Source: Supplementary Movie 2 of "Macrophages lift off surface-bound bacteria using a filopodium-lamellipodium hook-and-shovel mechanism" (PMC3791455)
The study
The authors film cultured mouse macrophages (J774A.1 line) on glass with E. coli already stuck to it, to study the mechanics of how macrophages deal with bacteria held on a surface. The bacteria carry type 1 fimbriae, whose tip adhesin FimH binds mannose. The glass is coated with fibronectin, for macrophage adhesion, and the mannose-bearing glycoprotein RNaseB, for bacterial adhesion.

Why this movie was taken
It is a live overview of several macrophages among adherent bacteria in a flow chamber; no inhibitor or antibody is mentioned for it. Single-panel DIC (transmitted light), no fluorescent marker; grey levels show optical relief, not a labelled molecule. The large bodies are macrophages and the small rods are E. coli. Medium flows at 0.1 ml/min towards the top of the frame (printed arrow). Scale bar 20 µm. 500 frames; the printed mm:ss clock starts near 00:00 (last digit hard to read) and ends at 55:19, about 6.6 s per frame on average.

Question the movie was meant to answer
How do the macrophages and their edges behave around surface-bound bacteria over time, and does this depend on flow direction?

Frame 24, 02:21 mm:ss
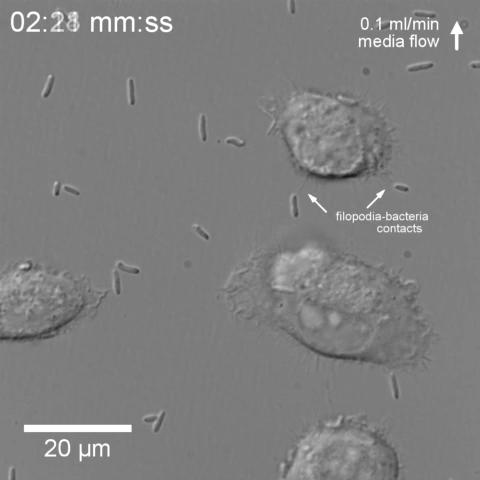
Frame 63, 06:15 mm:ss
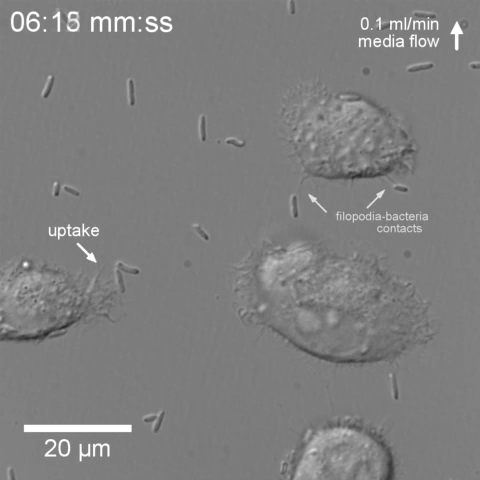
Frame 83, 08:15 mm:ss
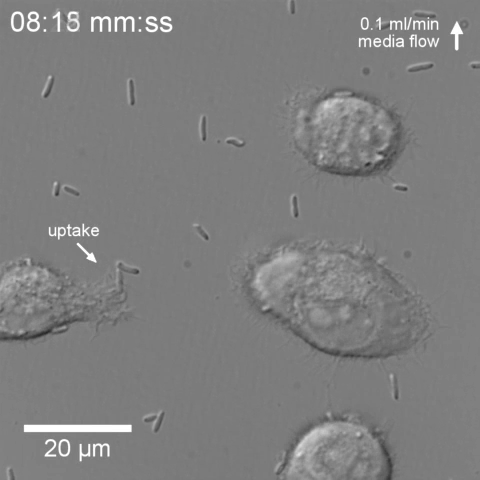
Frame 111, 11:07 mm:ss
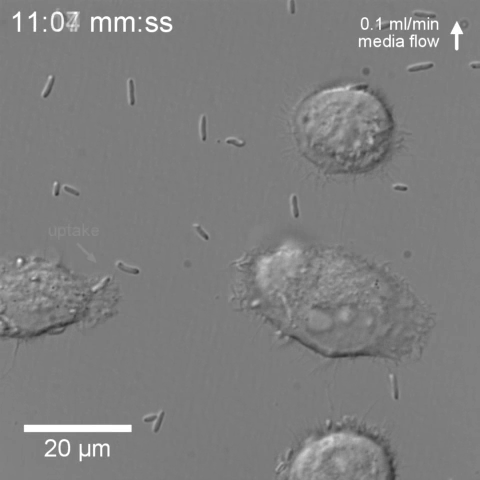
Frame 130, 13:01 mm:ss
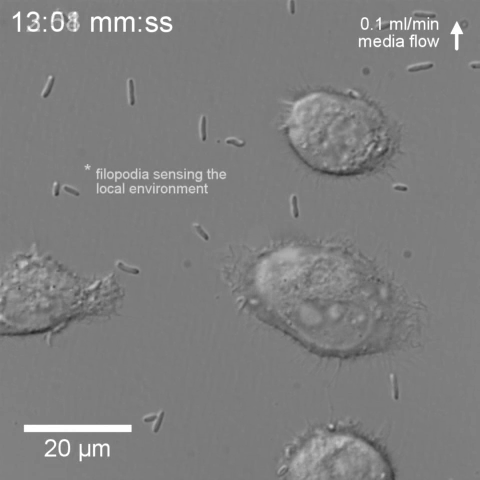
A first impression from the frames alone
One bacterium probably rides on a macrophage for over 50 minutes, flipping between flat and upright, without being taken up. Seen: a rod lies on the margin by frame 24, juts outward around frames 172-196 and becomes a bright compact spot from about frame 200. It is seen as a spot or short rod through the 300s and lies lengthwise again late, with periods when it is indistinct. The same cell overruns another, glass-anchored rod around frames 351-372. Inferred: attachment to the macrophage alone does not trigger engulfment here. It may be held at one pole, perhaps by FimH on surface mannosylated proteins. Possible reasons are a non-signalling receptor, too little contact area, a dorsal position away from active ruffles, or the lack of a rigid glass anchor to pull against.

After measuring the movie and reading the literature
A bacterium rides a macrophage without being eaten
One E. coli stays at the edge of a moving macrophage for most of a 55-minute film, tipping between lying flat, sticking out and pointing at the viewer, and is not seen to be swallowed; two other macrophages, one in another film, carry a similar rod.

Tests that would settle the biology are missing: no inside/outside label, no FimH control for this rod, no matched comparison with glass-bound bacteria. What follows concerns behaviour, not cause.

The first reader's observation holds. A rod-shaped bacterium sits on the downstream edge of the upper macrophage from about frame 14-20 to frame 500. It lies flat for about 13 minutes, tilts outward from frame 130, stands out at 166-198, then becomes a bright spot, as expected when a rod points towards the viewer. It tips between spot and rod several more times and ends as a full-length rod along the edge.

It is not stuck to the glass: its hand-read centre wandered over about 5 by 4 µm, while two of two glass-bound bacteria stayed within one pixel. Measured coupling to the cell edge is weak (r 0.32-0.42, rod 11-18 px inside the segmented outline), because that outline follows filopodia.

Identity is likely, not proved. The clock skips nearly two minutes after frame 200 and nearly three after frame 400; tracking failed at both jumps, and the longest unspliced stretch is about 20 minutes. The rod is also hard to see at 254-287, 398-400 and 463-472, when a shallow cup cannot be excluded. At 166-198 almost its whole length is in the medium, so then it is clearly outside.

Similar rods occur on three of five macrophages watched at length. The left cell carries one on its upstream edge in nearly every sample from frame 1 to 496, so shelter downstream is not required. In Supplementary Movie 3 one stays on the lower right edge in every sampled frame for 40 minutes, mostly swinging from one end. The middle cell was not examined, the bottom cell was too crowded, and four other movies could not test it.

The explanation is less secure. The same cell overran a glass-bound bacterium at 351-372, so it can engulf; but that one lay at a ruffling tip and the rider on a quieter flank. Position, contact area, receptor and anchoring all differ, with one example of each. No rider was seen leaving the glass, so the film does not contradict the paper's lift-off sequence.

The source paper follows bacteria on glass and reports filopodial contacts lasting 40 minutes without uptake. I found no mention of carried bacteria, though Figs 1, 3, 4, 6 and 7 were not viewed. Bound but uneaten bacteria are familiar in phagocytosis assays, and pole-dependent engulfment is known for filaments. This is a new case of a known kind.

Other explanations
1. Rod anchored to glass beside the cell: against, it moves 4-5 µm while 2 of 2 glass rods move at most 1 px; for, it stays in the same general region and looks like glass rods in its dark phases. About 3%.
2. Different bacteria account for different appearances: for, two clock jumps, indistinct periods, tracking failures at the jumps; against, continuous tipping through most transitions and same size and place on both sides. About 15%.
3. Partial or transient cup: for, weak bump 254-287 and outline-like look 463-472; against, free projection at 166-198 and sharp full-length rod later. About 20% for a partial cup at some time; full internalisation with re-emergence under 5%.
4. Ruffle, bleb or microvillus imitating a rod: against, rod shape and size comparable with glass-bound bacteria in the flat phases. Under 3% for those phases; possible for weak bumps alone.
5. Dead, unfimbriated or poorly recognised bacterium held non-specifically: nothing in DIC tests this; open.

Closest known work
Nearest opened: PMC3791455 (source; opened). Same cells and bacteria, filopodial contacts up to 40 min without uptake; those bacteria are on glass and held at a distance. Left as new: rods carried on the cell body itself without visible uptake for tens of minutes.
PMC11410268 (passages opened): engulfment of uropathogenic E. coli depends on size and shape; cites work that filament engulfment relies on attaching to the pole. Differs: short rods here, carried and not seen engulfed.
PMC3871431 (Legionella filaments): could not be read. Moller 2012 Nano Lett, 'race to the pole', same group: seen only as a citation, not read; it might show similar states.
PMC2991294, PMC11025115: not opened, abstract openings only; models and artificial membranes.
Bound-but-uneaten bacteria are an ordinary class in phagocytosis assays (established knowledge, the reason for inside/outside staining); no tracked example was found in the searches.

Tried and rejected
Glass anchoring: rejected by comparison with fixed rods. Repeated frames: none found; two splices found. Automatic whole-movie tracking: failed at both jumps, replaced by hand-read positions. Margin coupling: only weak, r 0.32-0.42, rod 11-18 px inside the segmented margin; not used as proof. Bottom macrophage: too crowded. Left-edge rod in Movie 3 from about frame 145: moves with the margin, inside or outside unclear; not counted. The claim that the film contradicts 'lift-off then uptake' was dropped: lift-off of a rider was never seen.

